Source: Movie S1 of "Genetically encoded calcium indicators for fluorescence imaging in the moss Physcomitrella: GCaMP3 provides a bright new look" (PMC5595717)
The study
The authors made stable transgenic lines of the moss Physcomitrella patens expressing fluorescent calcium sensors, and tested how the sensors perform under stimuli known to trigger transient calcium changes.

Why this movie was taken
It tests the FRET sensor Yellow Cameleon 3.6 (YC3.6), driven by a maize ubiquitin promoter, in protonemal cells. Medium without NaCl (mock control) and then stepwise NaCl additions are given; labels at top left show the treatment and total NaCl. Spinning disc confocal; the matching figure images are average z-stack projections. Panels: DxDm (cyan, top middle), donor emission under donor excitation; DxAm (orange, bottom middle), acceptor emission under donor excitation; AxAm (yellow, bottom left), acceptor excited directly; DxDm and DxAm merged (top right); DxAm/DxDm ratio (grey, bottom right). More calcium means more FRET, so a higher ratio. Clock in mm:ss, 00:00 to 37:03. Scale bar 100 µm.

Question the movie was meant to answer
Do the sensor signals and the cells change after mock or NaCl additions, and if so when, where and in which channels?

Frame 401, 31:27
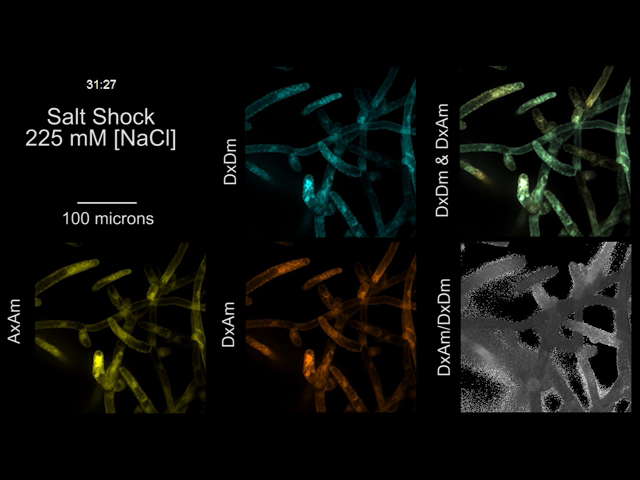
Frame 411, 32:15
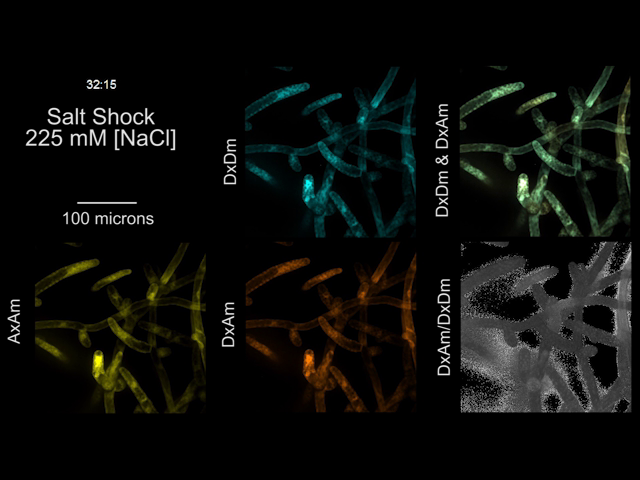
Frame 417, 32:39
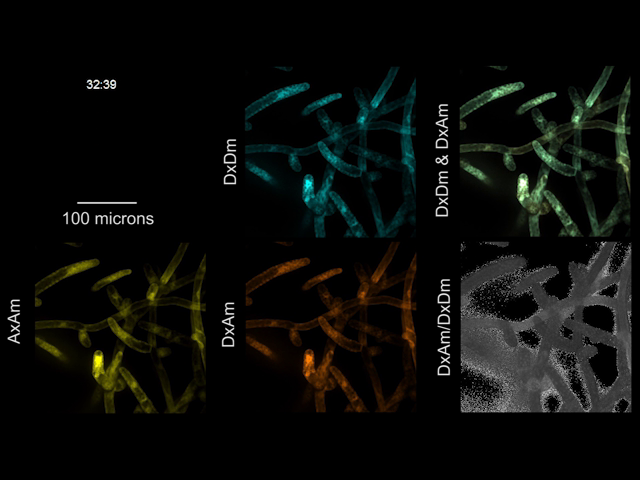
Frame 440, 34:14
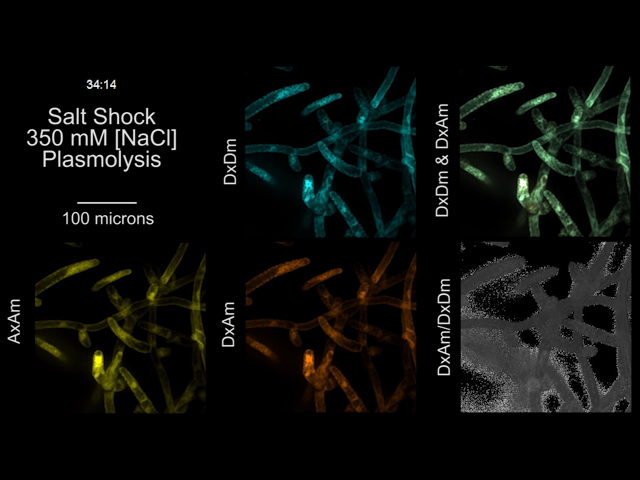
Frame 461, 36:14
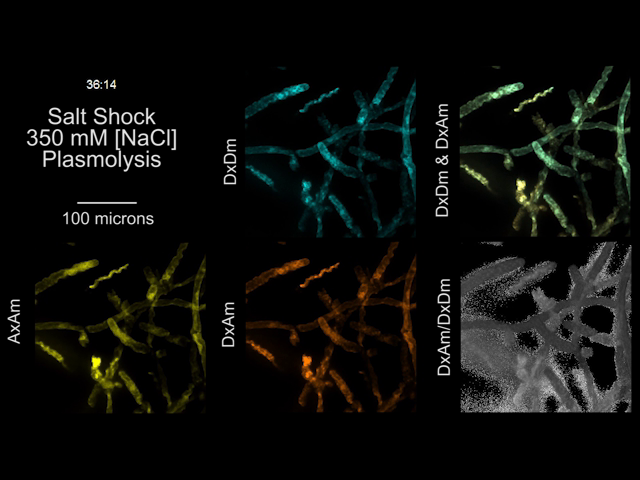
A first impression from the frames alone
Cells that fired most recently tend to respond late to the 225 mM step, as if refractory. Seen: before the step, the outer cell and middle of the long filament and the cross-filament fired at 26:16–28:15, and the long cell's short neighbour at 24:16–24:39. All stay low or nearly so at 31:27 and rise only at 31:50–32:39. The long round-tipped cell, last seen firing at 19:05, is among the first, at 31:04–31:27. The swollen cell and stalk are a weak point: they last fired around 22:41–23:53 but respond last of all. Inference: recovery of stores or channels could set response order, so the wave-like sequence need not come only from salt diffusion or cell-to-cell relay. I know of no test of this in this dataset.

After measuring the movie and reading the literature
Recently active moss cells answered salt later
In one moss recording, all four cells that had shown a calcium rise in the last seven minutes answered the next salt addition later than the typical cell, but three lie on one filament and a fixed order of response could produce the same pattern.

The claim needs three tests: that late cells are the recently active ones, that this survives control for a fixed order and shared filaments, and that it repeats. The first holds. The second came out against it, and the third is weak. A fourth, repeated equal pulses, cannot be run from these movies.

Cells in this movie show calcium rises one at a time, spontaneously and after salt. I recomputed the ratio from the two emission panels. At 225 mM, 4 of 4 regions active in the previous seven minutes rose later than the median, as did 4 of 13 others. Onset follows last firing with rho 0.73, or 0.67 when pooled into 12 groups, and position, brightness and sharpness do not explain it. The reader's timings are right.

The trouble is what 'last firing' means. For most cells that answered 150 mM, it is that response, and order at 150 and 225 mM agrees (rho 0.70). A fixed order of salt access, sensitivity or relay would therefore create the correlation. Controlling for 150 mM onset leaves 0.40, p=0.27, in ten regions; the converse control leaves 0.34, so the two cannot be told apart. Among cells whose last event was something else, the relation rests on one filament: 0.55 (p=0.16) with its three regions counted apart, -0.09 when merged. Regions with the same 9-10 minute rest are spread over nearly two minutes, with the stalk last. The 150 and 100 mM steps are not significant, the latter with the opposite sign. One cell refires in 2.8 minutes.

What keeps the idea open is mainly one cell. The outer filament cell rose with the stub cell at 150 mM, fired again at 26:40, and then lagged it by 57 s at 225 mM. Even that rise fits its own rhythm. In the GCaMP3 salt movie, four of five recently active regions were late, but p is 0.051, or 0.13 once adjoining regions are merged, and rho is 0.13-0.28 over 45 regions.

The source paper gives field averages only. The idea is in print for this tissue: a chitin study reports longer delays after recent calcium activity and proposes a refractory period (PMC12944216). I found no salt test in a limited search.

So the timing is seen in one step of one movie; the cause is unresolved, and stores or channels are untested.

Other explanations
1. Refractoriness after recent firing (the reader's idea). For: 4 of 4 recent regions late; raw rho 0.73; one cell's rank change; at 150 mM the two cells that fired at 19:05 were absent or late; the chitin precedent in this moss. Against: gone once the filament is merged or 150 mM order is controlled; stalk and right-edge cells late after 9-10 min rest; not significant at 150 mM (rho 0.37, p=0.24), opposite sign at 100 mM (-0.64, p=0.17, 6 responders); one cell refires in 2.8 min. Contributes: 25%.

2. Relay or shared state along one filament. For: outer cell, middle and cross-filament light in sequence, and merging them removes the effect outside the 150 mM responders. Against: dropping that filament from all 12 groups still leaves 0.63, p=0.04, though that remainder is confounded with 150 mM order. Contributes: 60%.

3. Own rhythm. The outer filament cell's rise at 32:39 came 5.9 min after its last, within its own 2.8-5.9 min intervals, so it may not be evoked by salt. For that cell: 35%.

4. Chance from few units, chosen after seeing the movie: 25%.

5. Focus, ratio or bleed artefact: under 5%; brightness and sharpness do not predict onset.

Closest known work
Nearest: PMC12944216 (opened). Same moss protonema, GCaMP6f, chitin under flow. It states that initiation delays were longer after recent calcium activity and shortest after quiet periods, and proposes a refractory period (delay 55 v. 16 s in active v. quiet colonies; 25 to 64 s over repeated pulses). Same: the claim. Left as new: only whether it holds for salt, which this movie does not settle.
PMC13164986 (opened by keyword): review of refractory calcium behaviour in plant cells under biotic stress; no moss or salt-step case in the passages seen.
PMC12030502 (opened): moss aequorin; plants grown in saline show weaker calcium responses to H2O2; tissue averages.
PMC5111745 (opened): Chlamydomonas; delay to NaCl response shortens with dose; no firing-history test in passages seen.
PMC10434737 (opened): H2O2 long-distance signals in the moss; nothing on refractoriness in passages seen.

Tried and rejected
Position, sharpness or brightness as sole cause: unrelated to onset in the YC3.6 movie; in S2 onset is related to x (rho 0.33, p=0.03). Amplitude depletion: no relation. Absolute block of 4-7 min: rejected, one cell refires in 2.8 min. Same test at 100 and 150 mM: not significant. S2: weak. Control for 150 mM order and for the shared filament: effect lost; my first draft gave history 50% before this test. First time-point segmentation missed frames and was replaced. Cannot be run here: identical repeated pulses at varied intervals, and a mannitol or sorbitol match.

